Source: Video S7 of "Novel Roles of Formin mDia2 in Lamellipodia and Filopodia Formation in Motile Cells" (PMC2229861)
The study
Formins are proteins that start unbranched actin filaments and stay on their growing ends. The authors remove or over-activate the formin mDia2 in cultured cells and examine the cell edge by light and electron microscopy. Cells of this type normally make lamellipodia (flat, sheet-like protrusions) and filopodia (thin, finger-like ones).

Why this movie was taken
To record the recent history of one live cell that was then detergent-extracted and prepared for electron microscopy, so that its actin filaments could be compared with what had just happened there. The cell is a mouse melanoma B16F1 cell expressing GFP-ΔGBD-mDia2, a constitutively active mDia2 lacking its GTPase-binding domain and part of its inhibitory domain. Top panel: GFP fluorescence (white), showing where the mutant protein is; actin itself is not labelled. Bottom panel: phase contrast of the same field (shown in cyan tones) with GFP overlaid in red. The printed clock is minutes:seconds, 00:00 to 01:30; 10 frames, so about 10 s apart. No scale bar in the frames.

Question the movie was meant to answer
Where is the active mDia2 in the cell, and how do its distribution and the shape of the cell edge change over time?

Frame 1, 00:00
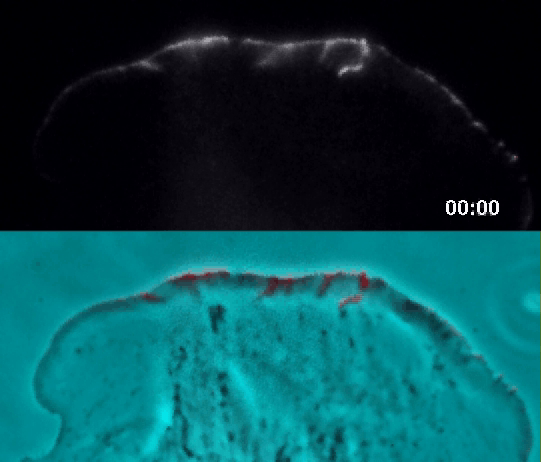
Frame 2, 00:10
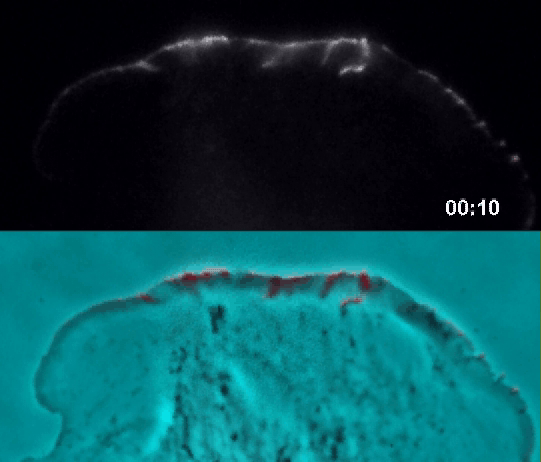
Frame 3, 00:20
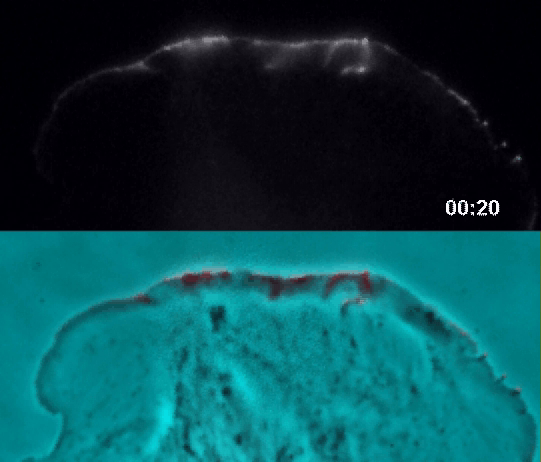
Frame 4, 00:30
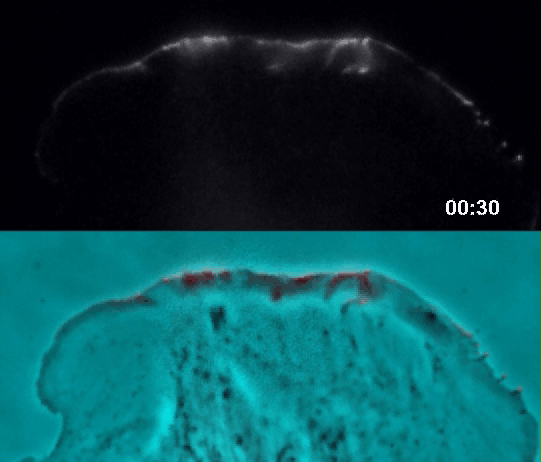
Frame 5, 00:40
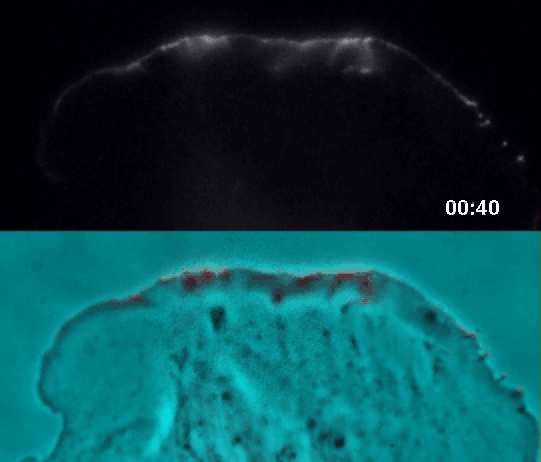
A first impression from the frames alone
A broad phase-dense margin fold shrinks to a focus before an mDia2-tipped spike appears beside it. Seen: the elongated phase-dense band behind the shoulder shortens and rounds to a spot by 00:40-00:50. It reaches toward a small bump carrying an mDia2 punctum at 01:00 and is replaced by a thin rod with a brighter mDia2 tip at 01:10. The band holds little mDia2 throughout, and it starts condensing about 30-40 s before the punctum is distinct. Known: microspikes can form in lamellipodia by convergence of filaments whose tips meet. Inference: a relaxing ruffle or thick actin patch may gather filaments first and formin may cluster afterwards, so the fold could seed the bundle rather than formin clustering starting it. The alternative is coincidence: the patch flattens while an independent bundle forms nearby and becomes visible as the background pales.

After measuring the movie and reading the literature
Dark edge band shrinks as a spike forms
At one spot on the edge of one cell, a dark, probably thick band shrinks to a spot about 10 seconds (one frame) ahead of the narrowing of a formin line in front of it, and a spike then forms there; the paper already shows this spike forming from the formin line, and whether the band helps to seed it is untested.

The tests that would settle this could not be run: actin is unlabelled, frames are 10 s apart, and there is one event in one cell. Within that limit, a dark band behind the right shoulder shrinks to a spot and a spike with an mDia2 tip appears there, as the first reader saw.

The shrinkage is real. The band shortens from 72 to 17 px by 01:00 and has nearly gone by 01:10-01:30, with a steady interior and drift under 3 px. Video S9 shows the same event enlarged, so it is not a second case.

The stated order needs correcting. The reader put the band 30-40 s ahead of a distinct mDia2 punctum. But mDia2 lies along that edge as a line from the first frame and narrows from 23 to 5 px by 00:50. Comparing like with like, the band reaches half length near 26 s and the line between 33 and 45 s, so the band leads by about one frame. That speaks against my first reading, that neither leads. Frame-to-frame changes are not correlated, so the two declines cannot be called coupled.

Is the band lost or gathered? Whole-band darkness falls about thirty-fold, which points to thinning. Directly behind the line, however, darkness holds until about 00:50 and falls only as the rod appears, which fits a band drawn into a focus. mDia2 is not simply gathered either: its summed signal drops before the dot brightens. At the one other convergence measured, darkness behind the line fades by 00:30 without leaving a focus, and a spike forms all the same. So the focus accompanies 1 of 2 measured convergences and is not required. Other parts of the front also fade in these 90 s, so chance remains a serious rival.

Aligned through three GFP dots, the last dark focus falls on the root of the bundle in the electron micrograph, to within about 2 movie pixels. There the bundle tapers into sparse network, with no clear thick remnant.

The source paper uses this spike as its second example (Fig 8F,G,I,J; Video S9), reports the line condensing to a dot, and proposes actin loss at the rear. All 31 nascent filopodia in its six cells arose from lines. It does not describe the band in the passages read, though Fig 8G shows it. Actin before filopodia is known with myosin X (PMC5651867) and in neurons (PMC4381785).

I infer that margin thinning and mDia2 convergence are overlapping parts of the reported change (about 0.65). Seeding by the fold stays open at about 0.15.

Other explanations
1. Fold gathers filaments and seeds the bundle (first reader): about 0.15. For: one-frame lead and retained local darkness, darkest pixel at 00:30 (0.22), focus on bundle root. Against: mDia2 is already on that edge; whole-band darkness is lost. At the neighbouring mDia2 line, which narrows 25 to 6 px, darkness behind it fades 50, 34, 18, 2.5 by 00:30 and leaves no focus before its spike rod darkens later. So a contracting focus accompanies 1 of 2 measured convergences. But early fading before narrowing occurs in that neighbour too.
2. Coincidence of a flattening ruffle with an independent bundle: about 0.18. For: several edge sectors fade over the same 90 s; n=1. Against: rod root lies at the focus.
3. Focus, drift or display artefact: about 0.02. Against: stable interior, small drift, same in S9.

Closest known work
Nearest: PMC2229861 (source, opened): the same spike and convergence, with proposed rear depolymerisation. Left as new: only the roughly 10 s lead of the dark band and its focus at the bundle root, in one event.
PMC5651867 (opened): actin and Arp2/3 accumulate over a broad edge stretch before myosin X, then narrow as myosin X clusters and a filopodium starts. Same: broad structure narrows with tip-protein clustering. Differs: myosin X, labelled actin, actin gain first.
PMC4381785 (opened): actin patches precede 89 +/- 6% of dendritic filopodia. Differs: neurons, labelled actin.
PMC2910478 (opened): fishtail-shaped bundles start filopodia in lamellipodia; no fold collapse in passages read.
PMC10047565, PMC2538570: search openings only.

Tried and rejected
My first conclusion that neither band nor line leads was withdrawn after a check. I also withdrew the inference from Spearman 0.95 that they move in step. An automatic GFP full width and the first S9 width locked onto sub-peaks and were replaced by extent within hand-set windows, which is a subjective step. Polar unwrapping served only for the front-wide fade, since its bins mix bundles and folds. S8 was not used as a repeat. Spike odds at folds versus random sites were not computed. Seven searches found no paper on a margin fold collapsing into a filopodium, which is weak evidence.

